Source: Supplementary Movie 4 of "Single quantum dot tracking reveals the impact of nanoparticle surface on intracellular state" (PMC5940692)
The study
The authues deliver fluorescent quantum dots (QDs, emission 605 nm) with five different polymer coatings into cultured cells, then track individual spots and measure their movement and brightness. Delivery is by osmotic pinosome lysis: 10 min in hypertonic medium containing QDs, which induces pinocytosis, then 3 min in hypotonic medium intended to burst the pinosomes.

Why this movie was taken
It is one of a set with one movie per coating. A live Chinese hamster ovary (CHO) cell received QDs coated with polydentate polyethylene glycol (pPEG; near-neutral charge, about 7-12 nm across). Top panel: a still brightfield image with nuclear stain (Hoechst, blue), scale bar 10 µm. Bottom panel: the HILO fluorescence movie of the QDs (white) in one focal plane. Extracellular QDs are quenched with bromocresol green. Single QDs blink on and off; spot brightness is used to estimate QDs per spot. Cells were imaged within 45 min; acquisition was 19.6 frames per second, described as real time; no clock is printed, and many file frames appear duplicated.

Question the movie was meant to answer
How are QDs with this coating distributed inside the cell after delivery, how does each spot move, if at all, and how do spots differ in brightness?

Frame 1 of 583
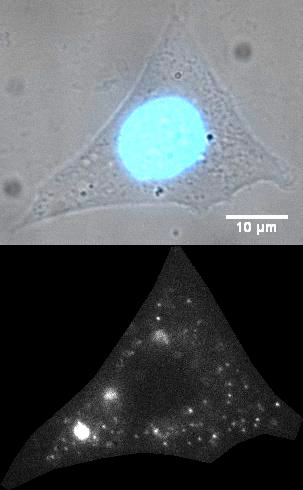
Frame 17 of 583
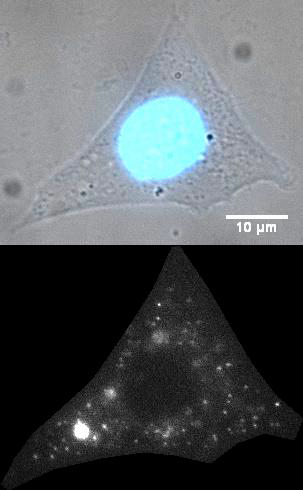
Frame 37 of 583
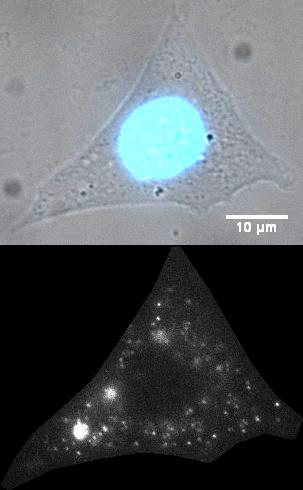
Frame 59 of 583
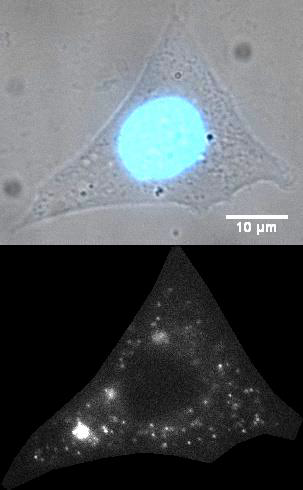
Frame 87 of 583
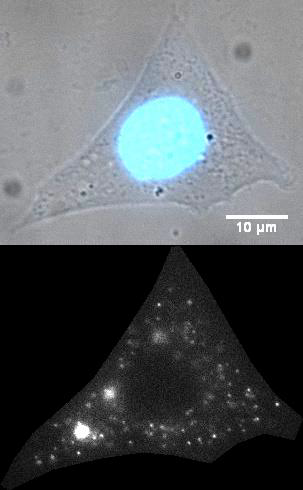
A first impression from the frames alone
QD mobility differs by region within one cell. Seen: spots in the upper arm and along the left nuclear edge return to the same positions throughout. Many spots in the right-hand cytoplasm change position, and several were followed wandering over 0.5-1 µm. My earlier count put almost all upper-arm and left-edge spots at fixed sites, but only about half of those on the right. One coating, dose and shock apply to the whole cell, so chemistry alone does not predict this. Inference: local thickness, cytoskeletal mesh, organelle density or the local fraction of burst pinosomes may set mobility. Higher spot density on the right could also create false linking.

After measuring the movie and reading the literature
Moving quantum dots cluster in some cell regions
In one hamster cell loaded with quantum dots, slowly wandering dots were detected about eight times more densely in the right-hand cytoplasm than in the upper and upper-left cytoplasm, while fixed dots were about equally dense in those two regions; the cause is untested.

What cannot be tested comes first: there is one pPEG cell, one focal plane and no structural marker, so neither the cause nor its repeat in other cells can be settled.

The observation itself stands in that one cell. Dots in the upper arm and along the left nuclear edge mostly stay put, while many on the right wander. With the paper's D cutoff of 0.02 um2/s, 14% of tracks are mobile in the upper and upper-left cytoplasm against 54% on the right. Counting each micrometre-sized site once, 4 of 20 sites against 32 of 44 are mobile. This holds in both halves of the movie, at matched brightness and for isolated spots. A region-free test also finds spatial structure, though it weakens at longer range and with coarser sites.

Crowding does not create it: fixed blinkers simulated at right-side density give under 1% mobile tracks, and thinning the right-side tracks leaves 55-57% mobile. Link-free measures agree, and drift is at most 0.06 um.

The map is not a clean two-zone split. The bottom and left arm are intermediate (26-27%), and in stricter subsets they do not differ clearly from either region. Some sectors outside the right reach 47-55%.

Fixed dots are equally dense in the upper-left and right regions, 5.4 and 5.3 per 100 um2 per frame, but about 10 in the other two; detected mobile dots are 0.37 against 3.07. So the upper region lacks visible mobile dots rather than holding extra fixed ones. I did not simulate how many dim mobile dots would be missed there.

I favour, at about 40%, that the focal sheet meets a slow cytosolic layer on the right and less above. Katrukha et al. placed a slow pool near 0.06 um2/s in the actin cortex and noted that slow recordings miss the fast pool; the right-hand mobile median here is 0.078. Against this, fluctuations at a coarse scale that includes defocused dots are also low above. Uneven pinosome bursting, local slowing and detection bias remain open.

Among five movies of other coatings or cells, spatial structure reached significance in one, at one scale, uncorrected, so no general layout is claimed.

The source paper says FCS gave a wide range of D in different cell regions for these dots in HeLa. I found no positional map in the parts I opened; Figs 1 and 5 were not opened. Regional mobility in cytoplasm is well known. This is a real single-cell instance of a known kind.

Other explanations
1. Uneven pinosome bursting, fewer released QDs in the upper arm (25%). For: it predicts equal fixed and unequal mobile counts. Against: imaging is tens of minutes after the shock and D near 0.1 um2/s should spread dots over several micrometres unless compartments persist (inference). Fixed spots are not shown to be vesicular.
2. Local mesh or viscosity slowing the same QDs (20%). For: mobile D is lower in upper+left (0.047 vs 0.078, but 17 tracks from about 4 sites). Against: slowing mobile dots below the cutoff should raise immobile density there, and it is equal in the two regions; total loading may differ, so this is not decisive.
3. Detection bias: dim or defocused mobile dots missed in the upper region (10%). For: spots slightly dimmer there; no detection simulation run. Against: matched-amplitude contrast holds, and coarse, linking-free variance shows it too.
4. False linking from density (<3%): rejected by simulation and thinning and isolated spots.
5. Drift or focus change (<2%): checks.
6. Distance from the nucleus alone: not sufficient. At 0-2, 2-4, 4-6, 6-9 um the right is 38, 50, 51, 53% mobile vs 2, 27, 14, 7%, though mobility does rise weakly with distance (rho 0.19).

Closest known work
Nearest opened: PMC5940692 (source), region-dependent D for the same pPEG-QDs by FCS in HeLa. Same idea; differs in cell type, method and lack of a map.
PMC5364406 (Katrukha 2017, passages read): non-functionalised QDs in COS-7 form fast and slow pools, the slow one placed in actin-rich cortex and reduced by latrunculin. Differs in delivery, probe and an axial rather than lateral contrast.
PMC9035719 (2022, passages read): nanoparticle-bearing vesicles move faster in periphery than near the nucleus. Differs: vesicular, microtubule-driven cargo.
Li et al. 2015 JACS on compartmentalised QD diffusion defined by ER: seen only as a title in Katrukha's references, not opened; perhaps the nearest precedent.
PMC10027447, PMC13596430: abstract openings only.
Left as new: only the measurement that in one CHO cell two regions share immobile density and differ 8-fold in visible mobile density.

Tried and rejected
Density-driven false linking, brightness mismatch, drift, change over time, linking distance, shorter tracks, site size: the upper+left versus right contrast survived all. The contrast of either region with the bottom and left arm did not survive every one (p=0.14 and 0.26 isolated; 0.85 upper+left at matched amplitude; 0.063 right at linking distance 2 px). Distance to edge: no correlation (rho 0.02). Distance to nucleus: weak (rho 0.19). Both treat tracks as independent. Duplicate frames: not found. Not run: simulation of missed dim mobile spots. Fast QDs above about 1 um2/s cannot be tested at this frame rate.

